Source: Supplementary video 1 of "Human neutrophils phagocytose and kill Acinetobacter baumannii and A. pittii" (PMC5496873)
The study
The authors isolate neutrophils from the blood of healthy volunteers, add clinical or reference strains of Acinetobacter baumannii or A. pittii at about 100 bacteria per cell, and follow the encounter in vitro by live imaging, immunofluorescence and electron microscopy.

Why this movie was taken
It is the live view of unfixed neutrophils with bacteria on a glass or plastic surface. The strain is not stated. NucBlue (blue), a DNA dye, was applied to show the multi-lobulated neutrophil nuclei. Three panels show the same field: left, merge of transmitted light and NucBlue; middle, transmitted light alone; right, the NucBlue (DAPI) channel alone in grey. The printed clock runs from 0.1 to 92.5 min, about 1.5 min per frame over 62 frames; it counts recording time, not time since infection. The legend places the recording between 2 and 3 h post-infection, which does not fully match the clock length. No scale bar is given.

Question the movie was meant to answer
How do living neutrophils and the bacteria around them behave over time, in position, shape, number and contact?

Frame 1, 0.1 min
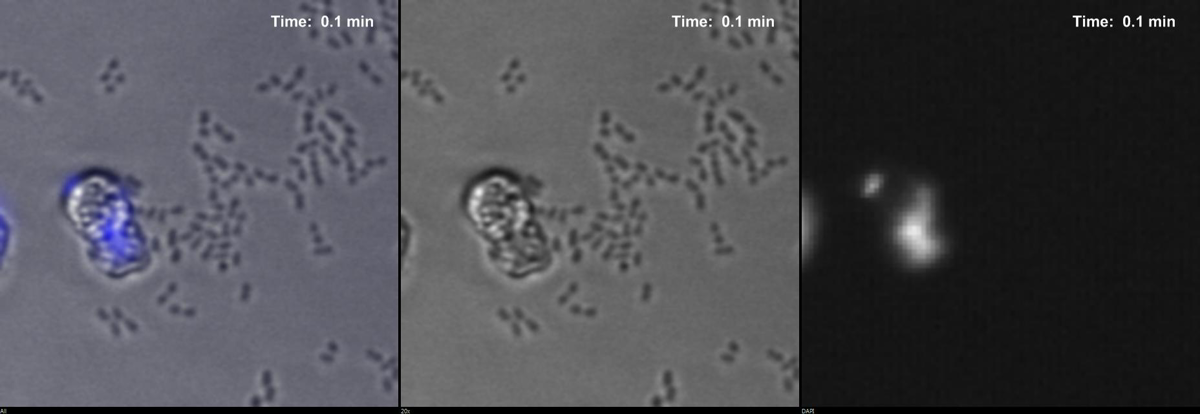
Neutrophils hunt by crawling: actin polymerises at the front, myosin II contracts the rear, and the flexible, lobed nucleus is carried along. On meeting bacteria, they normally bind them through complement, Fc and pattern-recognition receptors, engulf them, and kill them with oxidants and granule proteins; they can also release DNA traps. Acinetobacter are short rods without flagella, though many strains can twitch across surfaces using type IV pili. The movie tests which behaviour wins when the two share a surface: capture, killing, evasion or bacterial growth.

At the start, one neutrophil is fully in view and another is cut off by the field edge. The cell is elongated, with a rounded, granular end and a flatter end, so it is probably polarised, but a single frame cannot show its direction. NucBlue marks compact, lobed chromatin mostly in the flatter half, with no sign of a spread DNA trap. A small separate DNA spot at the opposite end may be a lobe joined by a thin strand, or ingested material. Many bacteria lie outside in pairs and loose clusters, consistent with division on the surface, and a few touch the neutrophil. They give no clear NucBlue signal, perhaps because they hold little DNA or exclude the dye, so transmitted light must be used to follow them.

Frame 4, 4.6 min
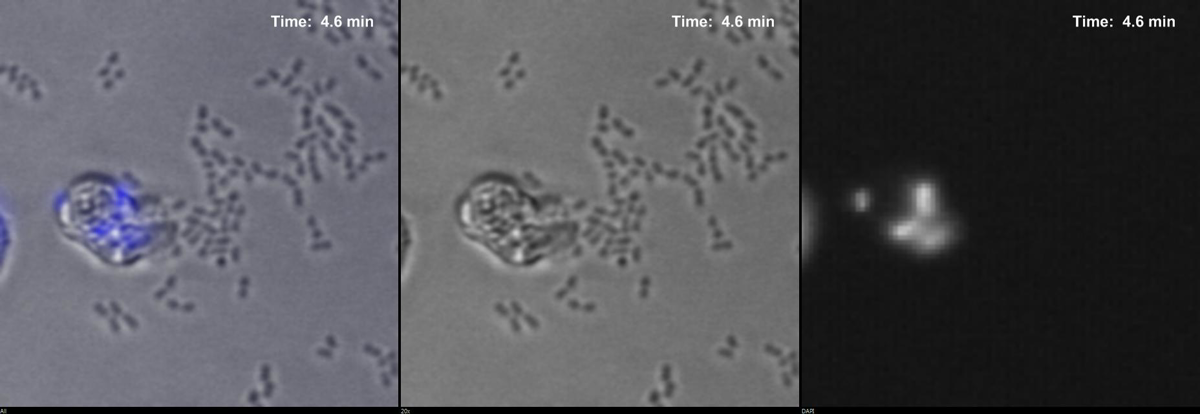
The neutrophil is repolarising toward the dense bacterial cluster beside it. Over the first three minutes it draws in its flatter end and becomes a compact oval, shifting only slightly. By 4.6 min it has pushed a thin, granule-poor sheet from the side facing the cluster, reaching the nearest rods. Such a lamella is probably driven by branched actin assembly under the membrane, steered by bacterial products such as formyl peptides or by receptor contact, though one extension cannot prove chemotaxis.

The nucleus is reshaped with the cell: the compact NucBlue mass opens into about three distinct lobes just behind the new front. Cytoskeletal forces on its flexible envelope could do this, although rotation would look similar. It stays condensed, so no DNA trap is forming. The small DNA spot travels with the cell and now lies opposite the protrusion, so it is attached or inside.

Bacteria away from the cell hold their positions. Rods under the sheet are touched or covered; uptake is not shown.

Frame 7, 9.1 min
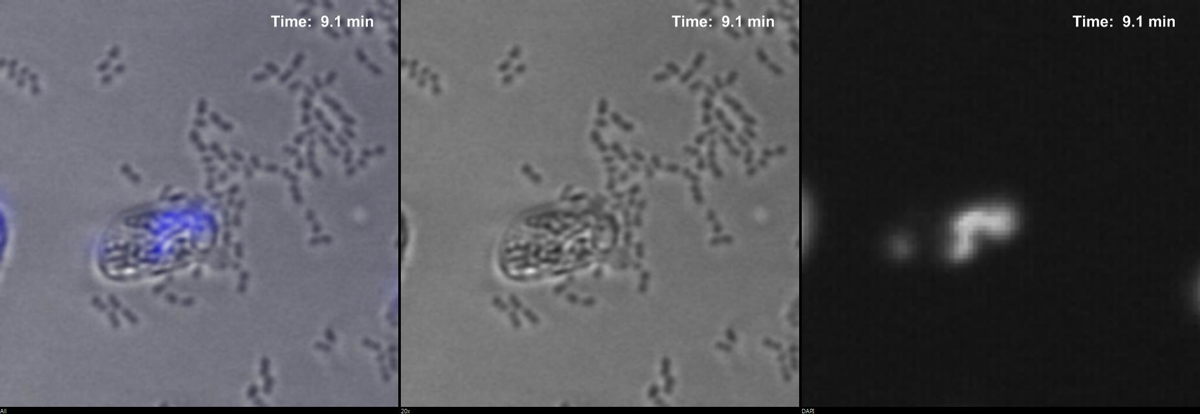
The neutrophil now turns its protrusion into crawling. The granular body flows into the thin sheet by about 6 min, then the whole cell elongates and advances roughly a third of its length into the cluster. The rear follows, which suggests that frontal actin assembly is coupled to myosin-driven retraction. The direction fits attraction to bacterial products, but the advance is slow for a neutrophil, perhaps because of adhesion or bacterial contact.

The nucleus leads inside the cell, changing from three lobes to a bent bar reaching the front, while the small DNA spot trails at the rear and dims, perhaps by leaving focus. The chromatin stays compact, with no trap released.

Rods on the cluster's near side disappear beneath or into the neutrophil, while others line its margin, so they may be engulfed, covered or pushed. A pair that lay against its flank is left outside, showing that proximity need not lead to capture. Distant bacteria stay put, and another NucBlue-positive cell is entering at the opposite field edge.

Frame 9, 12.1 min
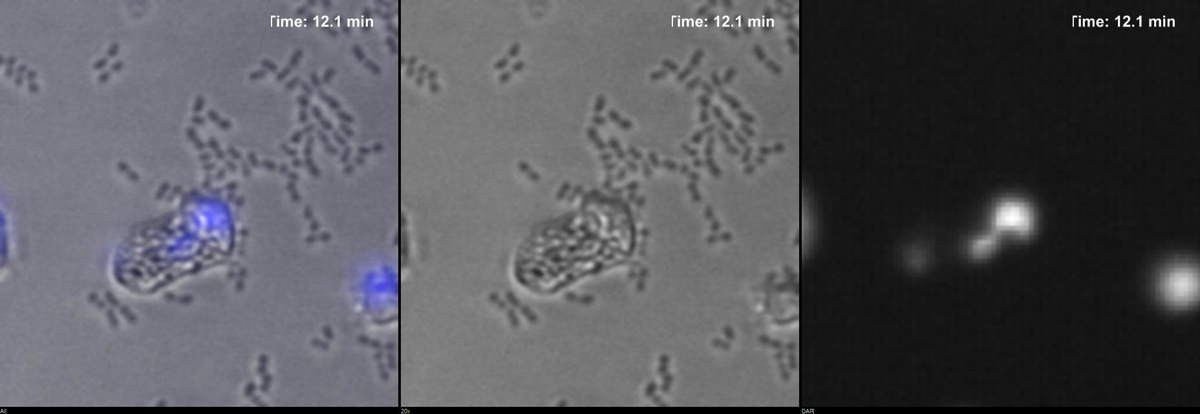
The neutrophil has now overrun almost all of the nearer part of the cluster. Front and rear advance about a sixth of a cell length, so the body still moves as a unit, slowly, while the front changes from a narrow leading end into a broad, rounded lobe against the remaining rods. Actin-driven spreading around contacted bacteria could widen the front, as could hydrostatic pressure from rear contraction; no phagocytic cup is resolved.

The nucleus moves into this lobe. Its bent bar persists at 10.6 min, then by 12.1 min most NucBlue signal lies in a bright round mass with a narrower tail. Lobes are probably stacking or being squeezed forward, rather than losing their segmentation. The dim DNA spot still travels with the cell.

Of about two dozen rods that stood free between the cell and the rest of the cluster at 3.1 min, only two or three positions are still uncovered and occupied. The others are beneath or inside the cell, apart from some perhaps pushed to its margin, and distant bacteria stay put. Elongated dark bodies fill the granular cytoplasm and could be ingested rods. The second cell slides into view within 1.5 min, then stops and its outline becomes ragged, by spreading or defocus. Its nucleus appears as one round blur, so its lobes cannot be judged.

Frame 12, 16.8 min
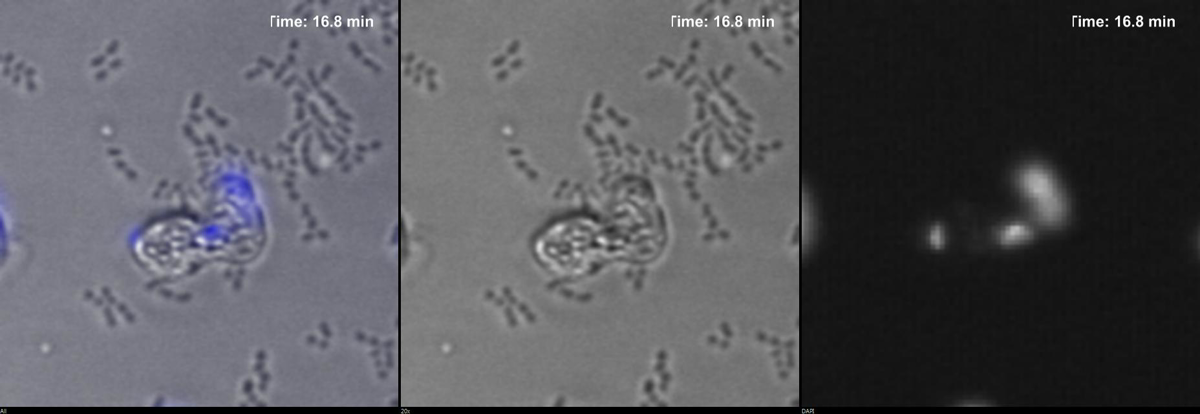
The neutrophil now stretches between an advancing front and a lagging rear. The front spreads along the cluster while the rear stays anchored until about 15 min; by 16.8 min the rear has pulled in slightly and rounded up, joined to a crescent-shaped front by a narrow waist. Frontal actin assembly outrunning rear detachment, then myosin contraction, would explain this. Pinching into two fragments is possible, but the halves remain connected.

The nucleus spreads with the cell: its main mass elongates along the crescent, a smaller lobe lies in the waist, and the rear spot sharpens, so its earlier dimming was probably defocus. A linked lobe or ingested DNA remain possible. No trap is visible.

The second neutrophil had only paused: it rounds farther into view at 13.6 min, then largely leaves by 16.8 min, its nucleus elongating on the way. Rods near its path remain, so passage did not clear them. The cluster persists; the small group near the first cell's flank shifts and looks longer, through division or joining.

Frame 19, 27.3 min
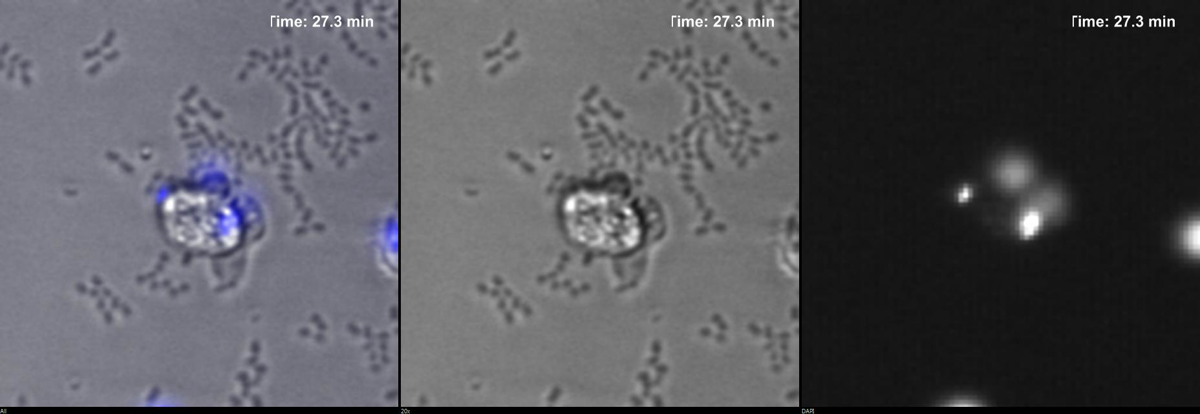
The neutrophil stops stretching and gathers itself beside the cluster. Its granular rear moves up against the front, then the broad front shrinks into rounded lobes by about 24 min, leaving a compact, strongly granular body. Myosin contraction, with weaker frontal actin assembly or adhesion, probably drives this. The halves rejoin, which weakens the idea of pinching apart. By 27.3 min a thin, granule-poor sheet extends on the side away from the cluster, perhaps a new front, though no turn is shown yet.

The nucleus resolves into three rounded masses between 18.3 and 19.8 min. Two are blurred and one is sharp and bright, so the lobes probably lie at different heights as the cell thickens; chromatin condensation, as in early apoptosis, remains possible. The separate spot persists, and no trap appears.

The gathering rear bares a strip of surface that carried rods before the cell crossed it, and by 22.8 min only one of five re-exposed rod positions is still filled. This favours uptake, or carriage with the cell, over mere covering. The larger bank of rods beyond survives. Isolated groups that no neutrophil touches enlarge in place: one of four rods at the start has lengthened and split into about seven, so the bacteria divide. Another NucBlue-positive cell enters at the field edge.

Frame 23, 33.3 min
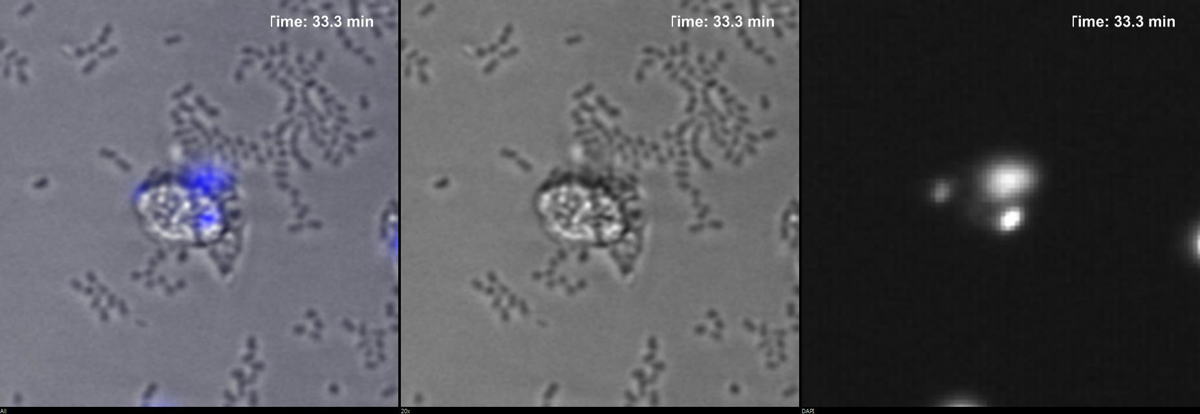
The neutrophil extends a sheet without following it. The thin lamella on the side away from the cluster lengthens until about 30 min, then narrows to a tapered, coarser tip by 33.3 min. The granular body meanwhile stays by the cluster and shifts slightly sideways, away from the sheet. This weakens the earlier suggestion of a new crawling front. Actin assembly can probably still push the membrane out, but traction or polarity is too weak to commit the cell. The tip's texture could be ruffling, granule entry or covered rods. The rounded lobes facing the cluster flatten by 30 min.

The two blurred nuclear lobes converge into one brighter mass, while the sharp lobe stays distinct. Overlap or a focus change would explain this, although progressive condensation remains possible. The outlying spot persists but blurs, and no trap appears.

The bank of rods beyond the cell survives. Lone rods that newly appear on bare surface probably settle from the medium, so they need not mean division, unlike the isolated groups that enlarge in place. The cell at the field edge leaves and returns, which shows neighbouring neutrophils can still move.

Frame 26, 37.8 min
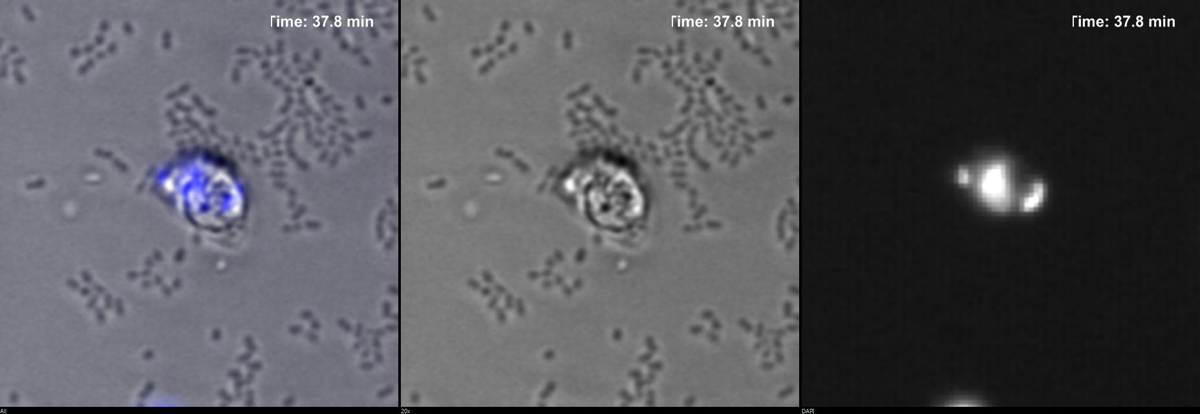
The neutrophil abandons its outward sheet and rounds up beside the cluster. The sheet shortens from 34.8 min and is only a faint fringe by 37.8 min, while the opposite flank pulls in and the body shifts about a fifth of its length, along the cluster and slightly into it. Actin disassembly in the sheet and cortical myosin contraction probably drive this. No row of rods is uncovered where the sheet lay, so its coarse texture was probably cell material, or rods drawn in with it.

The move bares ground where the nearer part of the cluster stood at the start, and that ground is empty. Eight former rod positions are exposed and none holds a rod, while about four-fifths of positions in an untouched part of the cluster are still filled. The neutrophil has therefore cleared what it crossed, probably by phagocytosis, which human neutrophils readily perform on A. baumannii in other work [PMC7703911]. Carrying or pushing some rods aside is possible, and no single engulfment is resolved.

The nuclear bodies rearrange into a row: the main mass moves centrally and brightens, the small spot draws closer, and the sharp lobe lengthens into a beaded crescent. This suggests flexible segmented chromatin and weakens the case for apoptotic condensation, though focus also affects brightness. No DNA trap appears.

The bank of rods facing the cell persists. Blurred, bright rods newly in view are probably floating bacteria, supporting settling. The neighbour at the field edge leaves again.

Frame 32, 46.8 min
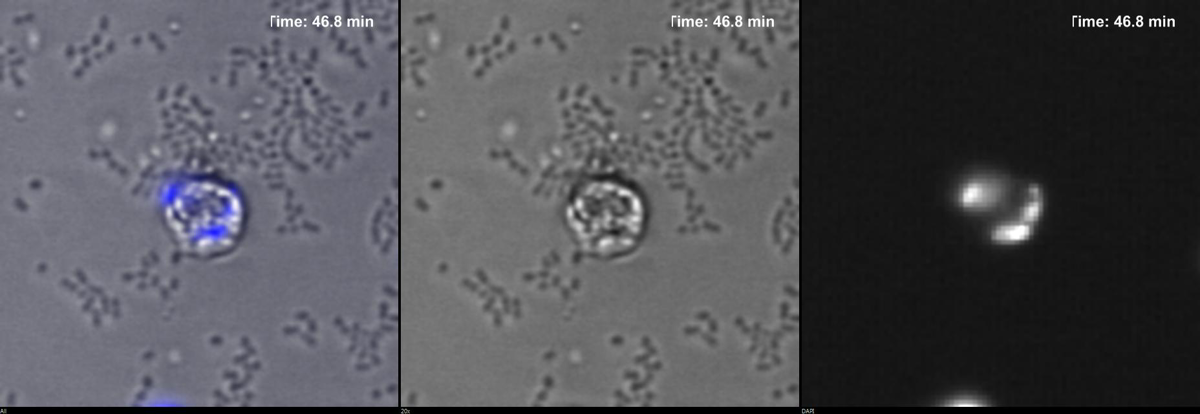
The neutrophil stays rounded but active, then backs away from the cluster. On the side facing away from it, a small bulge appears at 40.8 min, is gone by 42.3 min, returns at 43.8 min and broadens into a thin fringe. Short-lived actin protrusions or pressure-driven blebs could produce this. Most of the retreat, roughly a fifth of a cell diameter, comes in the last 1.5 min, probably as myosin contraction and local detachment shift the body toward that side.

The nucleus unfolds: the central mass opens into a curved band by 40.8 min, and the lobes then spread around the cell's edge until two form an arc at 46.8 min. The small outlying spot merges with the main mass from 42.3 min, favouring a nuclear lobe over ingested DNA, though overlap remains possible. Such mobile lobes argue further against apoptotic condensation, and no trap appears.

Rods now show along the margin vacated toward the cluster, either uncovered or newly settled, and the bank behind them persists. The ground the cell crossed earlier stays bare where it is exposed. The neutrophil therefore removed the rods it overran, but contact at its edge has not eroded the rest.

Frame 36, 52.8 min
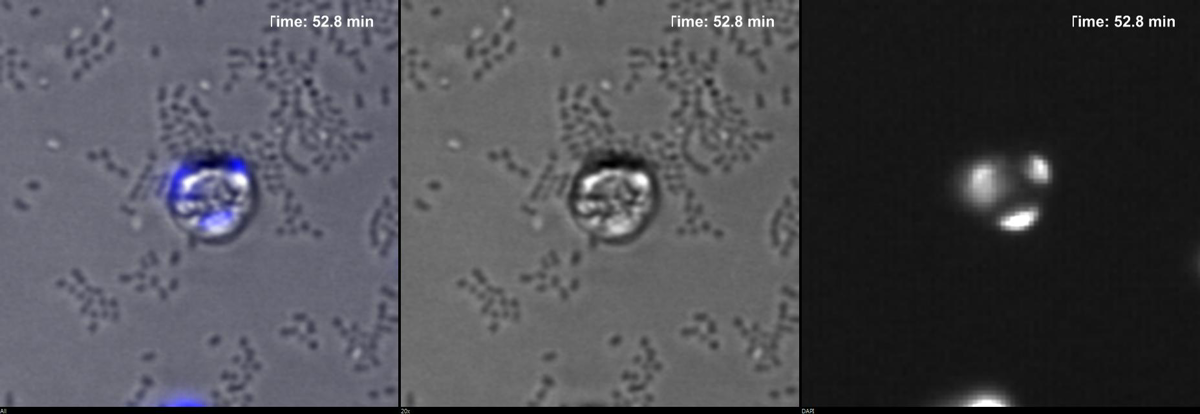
The neutrophil reverses its retreat and presses back against the cluster, still rounded and without a lasting leading edge. It moves about a fifth of its diameter over six minutes, so the earlier backing away was one swing of a cell shifting in place rather than disengagement. A fringe flattens against the surface on the far side at 49.8 min and a short point juts from one flank at 51.3 min, but both are gone by 52.8 min. Actin probably keeps starting protrusions that myosin tension and weak polarity do not sustain.

The nuclear arc separates into two lobes by 49.8 min, and one slides toward the cluster and sharpens. With the broader, blurred mass, three lobes now ring the cell's edge, as expected of a segmented nucleus whose linking strands are too thin to resolve. Late apoptotic fragmentation could look similar, but the cell still moves; no trap appears.

Rods in neat rows remain beside the flank, and the bank facing the cell persists though its rods rearrange, so contact at the margin removes none visibly. This differs from the earlier crawl, when rods under the advancing body vanished.

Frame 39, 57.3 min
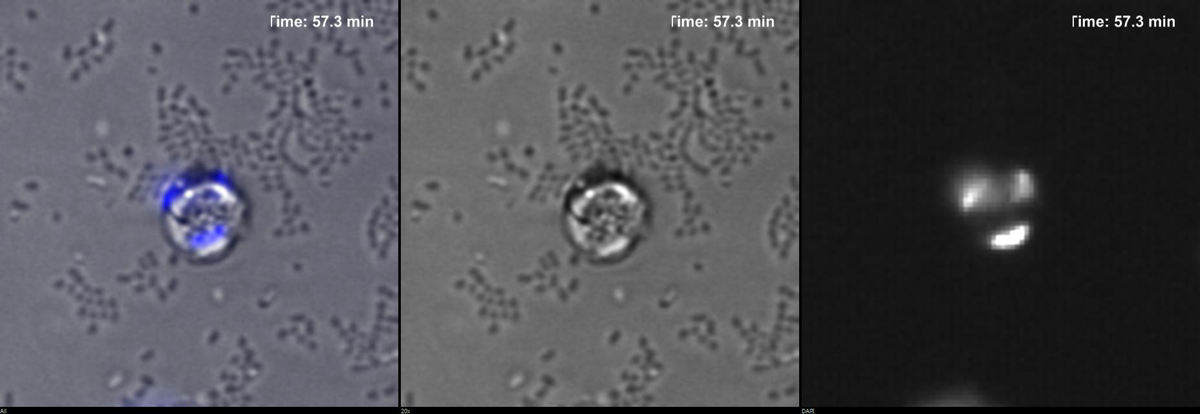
The neutrophil swings back from the cluster again, staying rounded with no lasting front. It retreats about a fifth of its diameter, mostly in two short steps before 54.3 min and after 55.8 min, with a brief angular outline between them. Myosin tension with uneven, changing adhesion could move it this way, but a passive push is harder to exclude in such a rounded cell. Its interior turns more coarsely speckled; the dark grains could be granules or ingested rods, and transmitted light cannot separate them.

The three nuclear lobes travel with the body. Two draw closer, with faint NucBlue signal between them by 57.3 min, as expected of joined lobes, although blurred light could bridge them. The third stays sharp and bright. The faint halo beyond the cell edge is probably defocus, so no trap is evident.

Rods remain along the vacated margin, and the cluster persists. Loose rods beside the flank rearrange, while blurred ones come and go, probably floating. The edge neighbour has almost left by 55.8 min.

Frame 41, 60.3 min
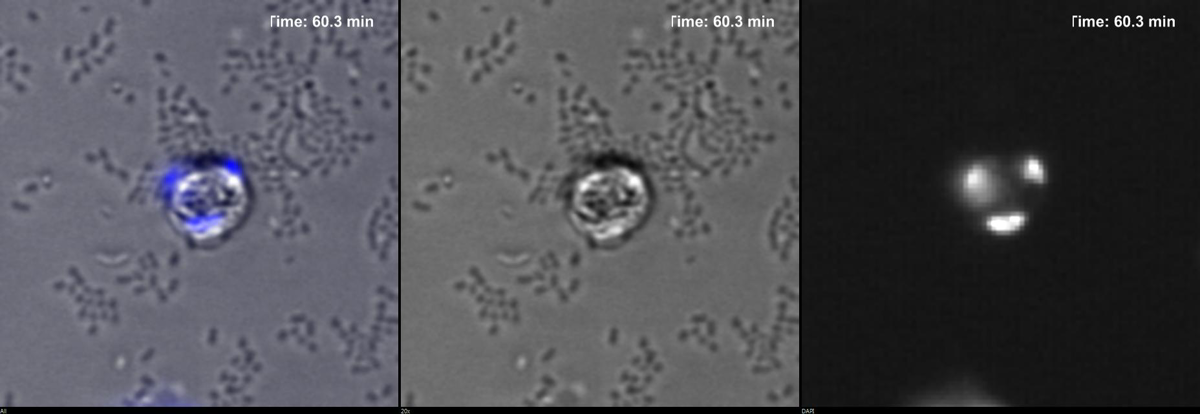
The neutrophil swings back into the cluster, regaining roughly the fifth of a diameter it had just given up. At 58.8 min its far side tapers to a blunt point while the body shifts toward the rods, and by 60.3 min that point has largely rounded in as the body moves again. A briefly anchored rear pulled in by myosin contraction would explain this sequence and makes purely passive drift less likely, though no lamella is resolved at the front.

The two nuclear lobes on the cluster side move apart, and the faint signal between them fades. This leaves a thin linking strand or blurred light as explanations for it. The smaller lobe sharpens and brightens, probably by entering focus, and chromatin stays compact without a visible trap. Coarser dark structures inside could be granules, vacuoles or ingested rods.

The cluster persists, while some loose rods beside it disappear away from the cell, so detachment can lower local numbers without uptake. Blurred, elongated forms change place between frames, probably floating bacteria.

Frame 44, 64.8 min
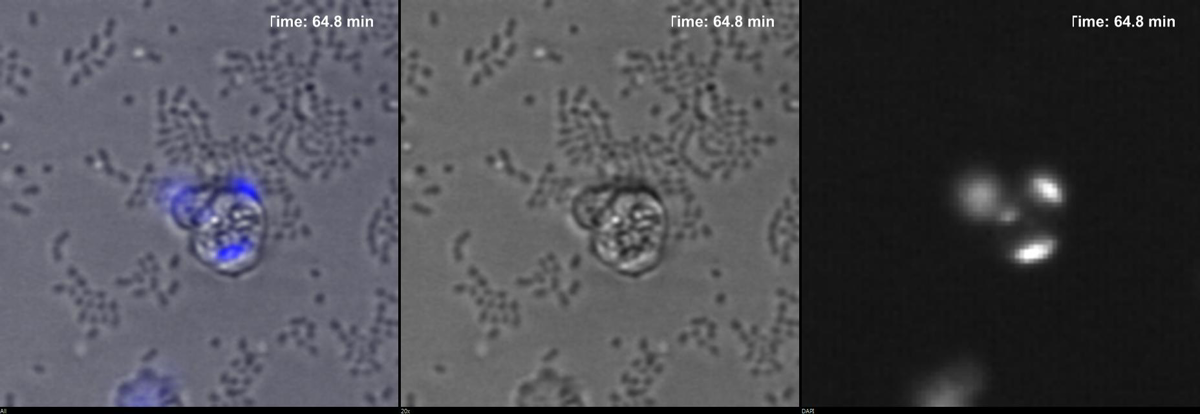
The neutrophil stops moving as one rounded body and becomes two-lobed. It broadens along the cluster by 61.8 min, and a smoother bulge stands out from one flank at 63.3 min. By 64.8 min a cleft separates this bulge from the larger granular part, which has backed away from the cluster. Cortical myosin contraction with uneven adhesion could hold one part while the rest pulls off. A large bleb, early fragmentation or an overlapping second cell would look similar.

The blurred NucBlue lobe stays almost in place by the bulge while the two sharp lobes move off with the granular body. A fainter fourth spot emerges beside it at 63.3 min and lies between the parts by 64.8 min, so the earlier three-lobe count was incomplete. It could be a small lobe or linking chromatin; no trap is visible.

Retreat leaves rods along the vacated margin, and the cluster persists. The edge neighbour crawls back into view, still motile.

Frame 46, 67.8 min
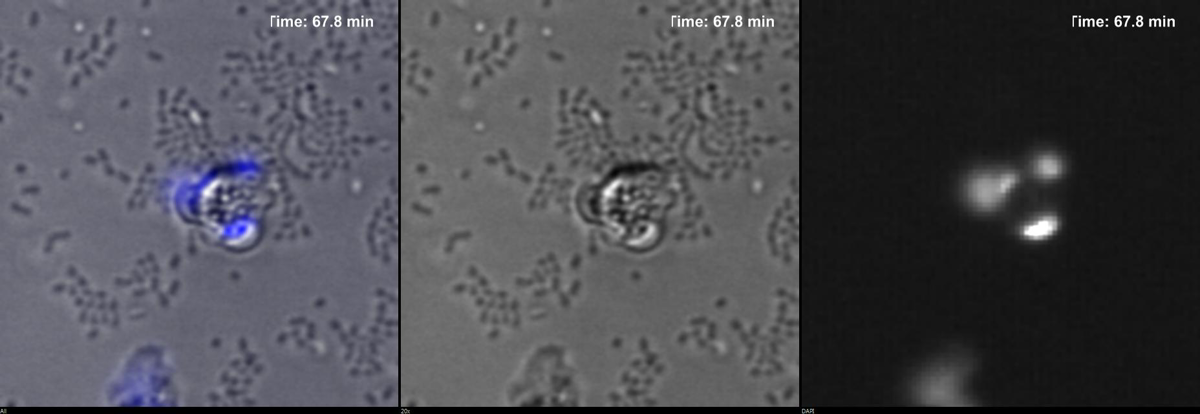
The neutrophil closes up again and swings back into the cluster, so the cleft was a passing deformation rather than early fragmentation. The parts stay joined at 66.3 min while the granular body begins to advance. By 67.8 min its far edge has drawn in by roughly a fifth of a diameter, and the flank bulge is only a narrow crescent beside it. Myosin contraction at the far side could drive this. A smooth, rounded knob now stands out there, either a pressure-driven bleb or a retracting rear, and the cell's stronger shading suggests that it has thickened.

The nuclear lobes move unequally: the blurred one barely shifts, while the other two move toward the cluster. The one nearest the cluster blurs, and the sharp one ends in the knob. The small fourth spot shifts around the blurred lobe, fitting a flexibly linked lobe. Chromatin stays compact, without a visible trap.

The advance covers some margin rods, but the cluster persists. The edge neighbour extends farther into view with a ragged, changing outline, still active.

